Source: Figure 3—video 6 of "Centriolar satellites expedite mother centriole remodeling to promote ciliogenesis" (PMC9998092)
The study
The authors made mice lacking PCM1, a core protein of centriolar satellites (small membrane-less granules around the centrosome and ciliary base), and examined centrioles and cilia in several tissues and cell types, including cells that carry many motile cilia.

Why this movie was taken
It is the wild-type control for a companion movie of Pcm1 −/− cells. Mouse tracheal epithelial cells (mTECs) were grown in culture and differentiated into multiciliated cells for 12 days at an air–liquid interface (ALI12). For live imaging the culture membrane was cut out and placed cilia side down on a glass dish in a drop of medium. This is a single greyscale panel of high-speed transmitted-light video with no fluorescent marker, taken with a 60× water-immersion objective; the methods give 250 frames per second. The printed clock runs from 0 to 996 ms. Scale bar 5 µm.

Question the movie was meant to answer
What movement, if any, do the cilia of wild-type cultured tracheal cells show, at what rate, and how does it compare between neighbouring areas of the field?

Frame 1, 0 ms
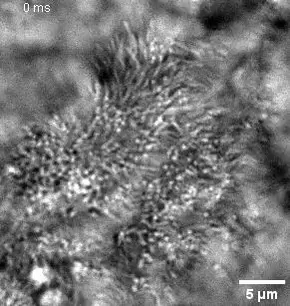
These wild-type tracheal cells have each built many motile cilia by day 12 at the air–liquid interface. A dense carpet about 30 µm across fills most of the field, more than one cell's apical surface would usually cover, so it probably belongs to several neighbours, though no cell borders are visible.

In multiciliated cells generally, each cilium grows from a basal body docked at the apical membrane. Its axoneme bends as ATP-driven dyneins slide the microtubule doublets in alternating sets, giving a power and a recovery stroke, at about 15 ± 5 cycles per second in other mouse tracheal cultures (PMC3602288). Basal-body orientation and fluid coupling between cilia align the strokes that move mucus. PCM1 scaffolds the granules that concentrate centriolar and ciliary proteins, and knocking it down in cultured multiciliated cells disturbs axoneme structure and beating (PMC7904937); this control sets the motility against which PCM1 loss will be judged.

At 0 ms, cilia along the upper margin and right side lie partly in the focal plane as slender shafts several micrometres long, whereas those to the left appear as packed dots, probably shafts or tips viewed nearly end-on. The shafts fan in different directions, so cilia may be at different stroke phases or have differently oriented bases. One frame cannot separate these, or show that they beat.

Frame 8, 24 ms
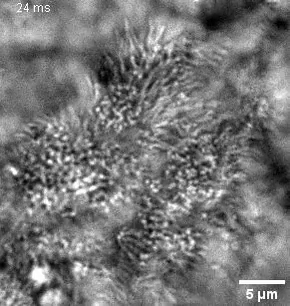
The cilia are beating: within 24 ms they re-angle over the whole carpet, while the rounded bodies beside them and the surrounding surface stay put, so this is not drift of the membrane. In the upper group, the dots at the inner edge widen into a compact field as slanting shafts disappear there, while cilia further right still lie as long, curved shafts. The dots probably mark cilia that have swung toward the optical axis, so the shaft-versus-dot difference at 0 ms reflects stroke phase at least in part.

Dynein-driven bending does not pause in this time: the upper cilia change posture about as fast from 16 to 24 ms as before, so no stroke reversal can be picked out, and power and recovery strokes cannot yet be told apart. The left group stays dotted, but its dots rearrange at least as quickly, so its cilia are probably just as active and simply seen more end-on. The lowest group slows after about 16 ms, a first sign that areas are not moving in step. Smoother gaps separate the groups, supporting several ciliated cells. No cycle has closed, so no beat rate can be given.

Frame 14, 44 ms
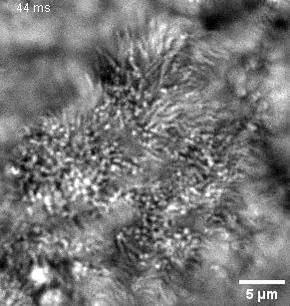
All the groups keep beating, and the fastest re-angling now falls at different moments in each. The upper group holds its compact field of dots until about 36 ms; the dots then spread and loosen from 40 ms, and slanting shafts appear at its outer left edge by 44 ms. Slower change followed by a quick one fits cilia leaving a stroke reversal, probably as dynein activity switches to the opposite doublets.

In the left group a fringe of shafts sharpens along the upper edge around 32-40 ms, and short slanted segments spread quickly from its inner edge into the smooth gap. The rest of the left group is no more active than before, so this is a stroke passing through one margin and not a quiet cell starting up. On the right, dots give way to short oblique streaks from about 28 ms, and the lowest group, slow until about 36 ms, begins to move faster at 40-44 ms. Neighbouring patches are thus out of phase, but a travelling wave is not established. No patch has clearly returned to its starting posture, so the beat period remains unmeasured.

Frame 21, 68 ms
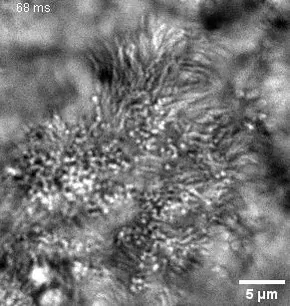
Cilia of the upper group make a rapid swing into the focal plane, so more of their length is visible. Re-angling on its inner left side is fastest at about 44-52 ms; shafts appear there first while dots persist further right at 56-60 ms, and by 68 ms nearly parallel slanting shafts occupy the left part and change much less. A fast phase followed by a slow one is what a beating cilium should show: isolated mouse tracheal cilia make a fast effective stroke, drift slowly, then recover (PMC6197291). Which stroke this is cannot be told from above. The similar angles suggest that neighbours bend together, probably helped by aligned basal bodies and fluid coupling. To their right, shafts settle into nested arcs, showing curvature along the axoneme.

The lowest group extends wavy shafts from its dotted area by 60 ms, so its cilia are motile too, with later timing. The left group stays mostly dotted, with its own dots still rearranging.

The upper group's posture at 68 ms does not match that at 0 ms, although both show shafts: the cilia have reached a different part of the stroke, and no full cycle has closed.

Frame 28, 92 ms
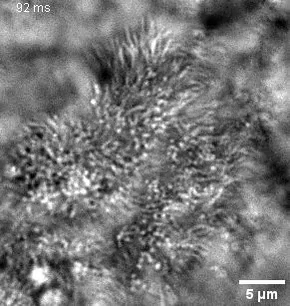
The cilia go on beating and the first cycle is now closing. The left group stays dotted to about 72 ms, then its dots stretch into short slanted segments by 80-84 ms, and by 92 ms these cover much of the patch as its upper fringe lengthens. Its cilia are probably bending away from the optical axis. Their arrangement differs from that at 44 ms, so the two episodes, about 48 ms apart, are different parts of one cycle and not successive beats.

The upper group holds its parallel slanting shafts until about 84 ms, the slowest part of its cycle so far; then those along its inner side, chiefly on the right, shorten into dots and short pieces by 92 ms, while its outer shafts stay long. The nested arcs beside it have also broken up. By 92 ms both the upper and the left groups have come back toward their 0 ms arrangement, which puts the beat near 90-100 ms, or 10-11 Hz; one return is too little to say whether the patches share a rate. The active moments still fall at different times in different patches.

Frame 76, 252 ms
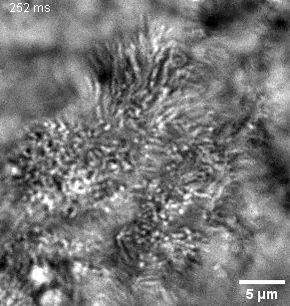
The cilia sustain a regular beat of about 10-12 Hz, and the carpet keeps its arrangement and strength of motion. In the upper group, dots gather at the inner left edge at 100-112 ms and form a compact field by 120-140 ms, give way to long, nearly parallel shafts by 172 ms, return at the left edge by 184-196 ms, spread by 208-228 ms, and yield to shafts again by 240-252 ms. Each turn takes about 96-104 ms, near 10 Hz.

The left group turns over faster: its arrangement at 92 ms recurs near 180 ms, and its coarse dots at 164 ms return by 252 ms, both after about 88 ms, or 11-12 Hz. The left cilia remain dotted at 252 ms while the upper ones have re-extended. The patches are therefore not just offset: the left one gains about a fifth of a beat on the upper in this time, as separate cells beating at their own rates would. Coupling between them, if present, is too weak to lock them here. Dynein switching repeats reliably within each patch, giving a steady wild-type baseline.

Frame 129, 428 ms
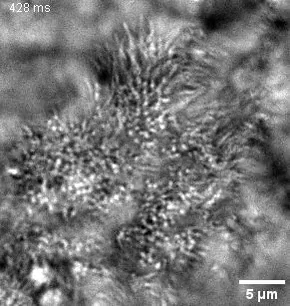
The cilia keep beating steadily, at about 10 Hz in the upper group, with no sign of slowing or weaker motion about two beats later. One beat can be followed closely: the upper group's inner dots at 336 ms give way to long shafts by 348-360 ms, dots return along its inner left edge at 372 ms and spread through its inner half by 404-416 ms, and its posture at 324 ms is back at 428 ms. This beat lasts about 100 ms.

The dots advance over about 30-40 ms instead of appearing together, so cilia within this group are probably slightly staggered, as fluid coupling can produce; a true metachronal wave is still unproven. The left group's upper-edge shafts are clearest around 372-392 ms and mostly gone by 416 ms, as the upper group's dots spread. Because the left group beats faster, this pairing of postures is a passing coincidence and not a fixed offset. Stroke direction is still unassigned.

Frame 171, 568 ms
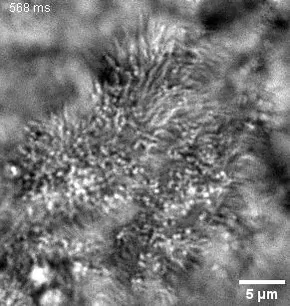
The cilia keep beating, and about one and a half cycles after 428 ms neither their reach nor their strength of motion has visibly declined. In the upper group the 428 ms posture is best restored at 520-524 ms, and the 476 ms posture is closely back at 568 ms, a period of 92-96 ms, or about 10.6 Hz. The short parallel shafts crossing the smooth gap beside the left group come back sooner, by about 508-512 ms, after only some 80-84 ms. Cilia a few micrometres apart thus complete their beats at different rates.

In the upper group, dots gather at the inner left edge at 488-500 ms, spread inward by 512-520 ms, and lie mainly on its right by 532 ms, while shafts lengthen behind them by 544-556 ms. Dots are back at the left edge by 568 ms. This repeats the earlier order, strengthening the case for a metachronal phase gradient within this group, probably from fluid coupling, although tips sweeping sideways could look similar. Coordination therefore seems local: ordered within a patch, loose between patches.

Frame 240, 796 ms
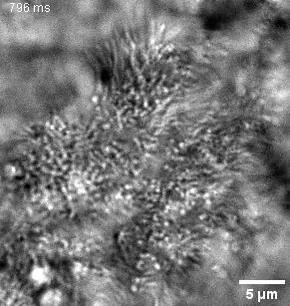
The cilia hold their rates and the carpet keeps its arrangement and reach. The upper group's 568 ms posture returns closely after one beat, at about 664 ms, and only loosely after two, near 756 ms, so its period stays near 95 ms (10.6 Hz) with some variation from beat to beat. At its left margin, a short bright shaft at 740-752 ms becomes a compact spot by 764-772 ms and stays there to 796 ms, almost exactly where it sat up to 708 ms. It is probably one cilium or a small bundle returning to the same posture each beat and lingering there for some 30-40 ms, so dynein switching repeats closely at this margin.

The upper group again passes from slanting shafts to dots, starting at its inner left edge at 752 ms and filling much of the group by 788-796 ms, which supports a consistent phase gradient. The patch just inward and to its right does the reverse: dots at 732-764 ms, then long shafts by 788-796 ms. That patch beats at only about 9 Hz, so this near half-cycle opposition is momentary; it slips by about 0.4 of a beat against the upper group in this time. Neighbours so close probably belong to separate, weakly coupled cells.

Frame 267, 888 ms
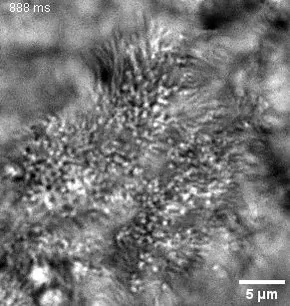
The cilia complete about one more beat, with no visible loss of reach or activity. The upper group's inner dots shrink by 812 ms and give way to slanting shafts by 828 ms. Dots then reappear at its inner left edge at about 840 ms and fill its inner half by 872-888 ms, so the same spatial order holds again. The bright spot at its left margin is back near its 796 ms place at 872 ms but gone by 888 ms. The 888 ms posture best matches that of about 792 ms, so this beat took close to 96 ms, about 10.4 Hz.

Neighbouring patches stay out of step. As dots re-form in the upper group at 840 ms, left-group cilia extend a fringe of shafts along their upper edge, and curved shafts sweep into the smooth gap at 828-856 ms, largely withdrawing by 888 ms. Dynein-driven bending thus stays regular within patches; aligned basal bodies and fluid coupling could explain the stagger within one, but flow is not visible here.

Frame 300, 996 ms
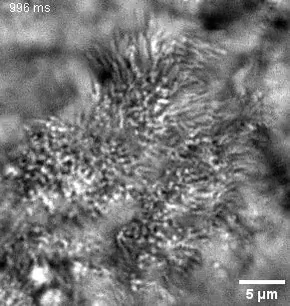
The cilia complete another beat, with no visible loss of reach at the end of the one-second recording. The clearest match is between 908 and 996 ms: an upright shaft at the upper group's inner edge and the shafts crossing the smooth gap both return to nearly the same places after about 88-92 ms. The compact spot at the upper group's left margin, gone by 888 ms, is back by 940-948 ms, stays until about 988 ms, and has gone again at 996 ms.

The upper group extends slanting shafts by 924-940 ms, and dots then spread from its inner left side by 960-980 ms. The left group's edge shafts are clearest around 940-960 ms. Over the recording the left group, at about 11.6 Hz, has gained more than half a beat on the upper group, at about 10.7 Hz, while the lowest group, at about 9.6 Hz, has lost about 0.8. Neighbouring patches therefore do not keep fixed phase offsets; each probably follows its own cell's rate, with any fluid coupling too weak to lock them. Dynein switching looks sustained and regular in this wild-type field, the baseline for Pcm1 −/− cells; stroke direction and mucus transport remain untested here.

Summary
Each motile cilium bends as ATP-driven dyneins slide its microtubule doublets, and many cilia on a cell together push fluid. Here wild-type tracheal cells beat throughout the one-second recording, and every main group is moving within the first 24 ms. Cilia alternated between shafts lying in focus and dots probably seen nearly end-on. The upper group repeated this about every 92-104 ms, with postures closely restored between 476 and 568 ms, 708 and 800 ms, and 908 and 996 ms. Its dots usually spread from the inner left edge over some 30-40 ms, suggesting staggered timing along the patch, perhaps through fluid coupling.

The carpet is a mosaic of patches several micrometres wide, each regular but with its own rate: about 11.6 Hz in the left and right groups, 10.7 Hz in the upper group, 9.6 Hz in the lowest and 9.1 Hz in the patch just inward and right of the upper group. Phase offsets between patches therefore drift; the left group gains more than half a beat on the upper group within the second. No slowing or loss of reach was evident by 996 ms.

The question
The movie answers most of this. Wild-type cilia beat continuously and repeatedly, at about 9-12 Hz with a median near 11 Hz, toward the lower end of the 15 ± 5 Hz reported for other mouse tracheal cultures (PMC3602288).

Neighbouring areas are all active but are not synchronous: at 788-796 ms the upper group was largely dotted while the adjoining inner patch showed long shafts, and such pairings change because the rates differ by up to about a quarter. Beating is ordered within patches and uncoupled, or only weakly coupled, between them. Stroke direction, a true metachronal wave and fluid transport remain unresolved. The companion Pcm1 −/− field also beats, mostly at about 6-9 Hz, so PCM1 is not needed for movement as such; one field each cannot establish slowing or changed waveform. In other work, Pcm1 knockdown in cultured tracheal cells left many cells with immotile or rotating cilia (PMC7904937).

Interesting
1. Some cilia hold one posture for part of the beat, then leave it abruptly: one at the left group's lower margin stays about 25-50 ms in each of ten beats, and the bright spot at the upper group's left margin lingers about 30-40 ms in later beats. This could be the slow phase between strokes, although cilia leaving the focal plane could look similar. Confidence is moderate; faster side-view imaging with single-cilium tracing would test it.

2. Beat rate changes in steps over a few micrometres, roughly where smooth gaps separate the groups, probably because each cell sets its own rate. Confidence is high that rates differ and moderate that cells are the units, since no borders are visible; the slower upper-right patch has no clear gap beside it. Frequency maps with a labelled junction marker, over longer recordings, would test this.

3. Cycle length varies: at the left group's lower margin the fifth hold, at about 450-500 ms, lasts longer and the next begins about 115 ms after it started, against a mean near 101 ms. This cilium's rate, about 9.9 Hz, is also below the left group's 11.6 Hz, so it may belong to another cell. The long beat could be dynein-switching noise or perturbation by neighbours. Confidence is low from one event. Longer recordings of isolated and crowded cells, with changed medium viscosity, would test coupling.

